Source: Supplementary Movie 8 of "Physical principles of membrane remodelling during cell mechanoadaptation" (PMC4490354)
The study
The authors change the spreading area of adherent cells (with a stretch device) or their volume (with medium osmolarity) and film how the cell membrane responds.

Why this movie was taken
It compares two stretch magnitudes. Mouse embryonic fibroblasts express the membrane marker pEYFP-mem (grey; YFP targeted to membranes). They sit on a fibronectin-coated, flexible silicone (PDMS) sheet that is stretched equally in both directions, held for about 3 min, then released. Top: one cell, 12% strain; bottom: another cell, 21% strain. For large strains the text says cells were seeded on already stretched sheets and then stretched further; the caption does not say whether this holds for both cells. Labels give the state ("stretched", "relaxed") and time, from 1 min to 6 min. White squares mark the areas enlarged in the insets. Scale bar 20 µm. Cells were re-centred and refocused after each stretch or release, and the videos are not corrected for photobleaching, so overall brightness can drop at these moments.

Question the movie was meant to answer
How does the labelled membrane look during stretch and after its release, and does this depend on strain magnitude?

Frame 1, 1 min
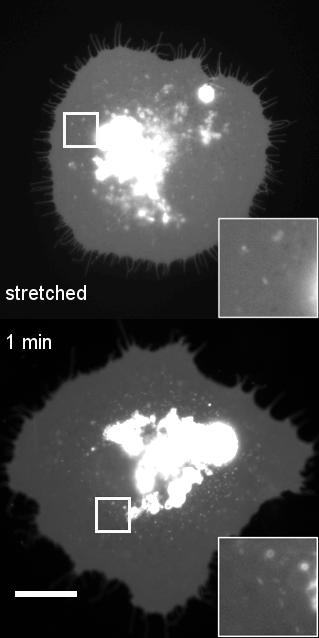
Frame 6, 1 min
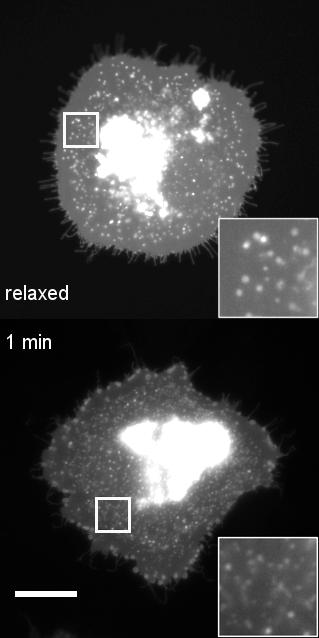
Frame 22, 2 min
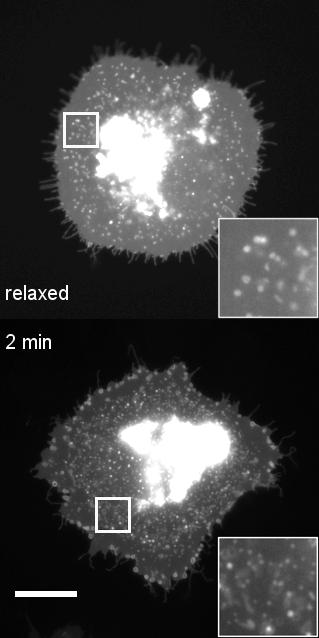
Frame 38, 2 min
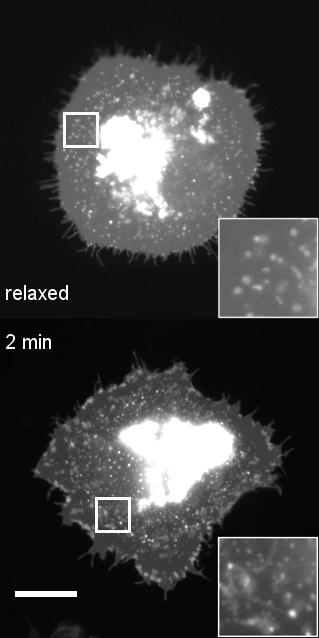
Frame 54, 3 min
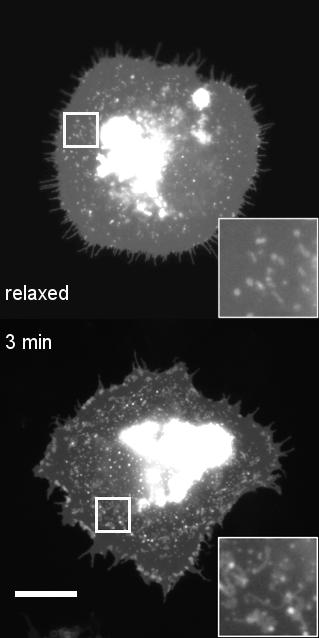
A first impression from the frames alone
Visible puncta seem too few and too faint to hold the membrane surplus, especially in the 21% cell. From my notes, the footprint falls by 12% in one cell and by at least a third in the other, so the surplus per remaining area is about 0.14 and at least 0.5 (a ratio of roughly 3.5). Puncta density differs only about 1.4-fold (about 8 against 11 per 100 µm²). If puncta held everything, each would need about 1.7 µm² of extra membrane in the 12% cell and at least 4.5 µm² in the 21% cell, counting one surface only. The puncta look about 1 µm wide or less and only modestly brighter than the sheet, and those in the 21% cell are not obviously brighter. This suggests a second store: unresolved wrinkles, marginal beads, slack fibres, marker-poor folds, rapid uptake, or elastic relaxation of the bilayer and slippage of its edge. Saturation, display scaling and different cells prevent closing the budget here.

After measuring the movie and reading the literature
Visible dots hold only part of slack membrane
In the one strongly stretched cell filmed, the bright membrane dots seen after release contain visibly less membrane than the cell footprint gave up, but mildly stretched cells measured the same way also come up short, so blur and slow filling may explain most of the gap and a hidden second store is not shown.

When a stretched fibroblast is suddenly released its footprint shrinks, and the membrane that covered the lost area must go somewhere. The first reader argued that the bright puncta are too few and too faint to hold it, above all in the 21% cell. There is only one such cell, and the blur and the bleaching needed to close the budget cannot be measured from this movie, so the cause stays untested.

The geometry is right in both cells: surplus per remaining area is 0.13-0.14 at top and about 0.53 at bottom. The puncta claims are less sound. Density is 12.5 against 15 per 100 µm², and puncta of the 21% cell are about twice as bright, 1.03-1.17 against 0.51-0.59 µm² of sheet-equivalent area. Soft focus at frame 6 hid this.

Puncta light above the local sheet, minus the stretched-state value, covers 48% of the surplus in the top cell at frame 6, but only 33-42% at frames 10-22. In the bottom cell it covers 25-30% at frames 10-22 and 34% at frame 36. The gap between the cells is thus modest at matched frames. Synthetic puncta show that blur hides part of the light. Allowing for plausible blur, the top cell reaches about 55-95% and the bottom about 35-57%, or 75% with the broadest skirt tried. Margin beads and fibres add about 8% of the lost area.

Six of six releases at 6%, in four cells of three other movies, also look short, at 39-67%, including both releases of the ATP-depleted cell. A raw shortfall is therefore normal for this method and is not evidence of a missing store. What remains is a somewhat lower share in one 21% cell.

The paper did this calculation at 6%, about 15% stored against 12%; my uncorrected values bracket it. At 12 and 22% it gives tubule length (Fig. 6b). Supplementary Fig. 3b shows reservoir fluorescence at 22% rising for about 1.3 minutes, so late filling is already in print; our cell rises slightly too (0.188 to 0.21). A later paper of the group finds 1.5% of membrane in spots after 5% stretch.

My reading: mostly optics and baseline, with slow filling and margin storage. An extra unresolved store at high strain is possible (about 20%). A sheet gradient seen only in the 21% cell (1.01 to 1.13) fits it, but so does haze from the cell centre. Raw confocal stacks of several 21% cells would decide.

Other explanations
A. Real second store in unresolved folds, mainly in the 21% cell (about 20%). For: inward sheet gradient only in that cell; compression makes 80-115 nm evaginations by electron microscopy (PMC10569792). Against: haze from the perinuclear mass gives the same gradient; sheet level fell 69.7 -> 57.6, uninterpretable with unknown bleaching; matched-frame shares of the two cells are close.
B. Rapid uptake before the first relaxed frame (under 10%). For: CLIC/GEEC uptake rises right after strain release (PMC6181995). Against: 2 releases of 1 ATP-depleted cell recover 41 and 67%, like the controls. Untested at 21%.
C. Elastic relaxation: a few percent area at most (established; PMC8564416 states rupture at 2-4%); too small.
D. Edge slippage: the '12%' outline shrank 6.7% linear, so the label is areal or cell edge and substrate differ; no fiducials. It does not change a footprint-based surplus.
E. Black-level drift 11 -> 18 (top), 2 -> 7 (bottom) grey levels: under about 10% on ratios.
F. Marker-poor folds: not testable.

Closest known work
Nearest: PMC4490354 (opened) closes the budget at 6% and gives length, not fraction, at 12/22%. PMC10569792 (opened, passages): same formula, human fibroblasts; after 5% equibiaxial stretch (about 10% area) spots hold about 1.5% of membrane. Same: visible spots hold less than the area change. Different: low strain only, not called a deficit. PMC6181995 (opened, passages): rapid uptake after release, no area budget. PMC8564416 (opened, passages): sub-resolution nanotube stores in isolated vesicles. PMC3909012 (not opened; abstract opening only): hidden area by capacitance. Left as new: only the stored fraction estimated for one 21% cell beside milder ones.

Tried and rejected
Whole-cell light conservation across release: rejected, perinuclear saturation (thousands of pixels at 255), unknown bleaching, drifting black level. Sheet-step test for hidden folds: rejected, same reasons. Radial profiles to measure the blur skirt: cannot tell skirts apart, because neighbours set the far level; real profiles were somewhat narrower than synthetic, which does not favour a near skirt. Bottom frame 6: softer focus (0.135 against 0.188). Substrate strain: no fiducials. Seven literature searches: no strain-graded area budget seen.

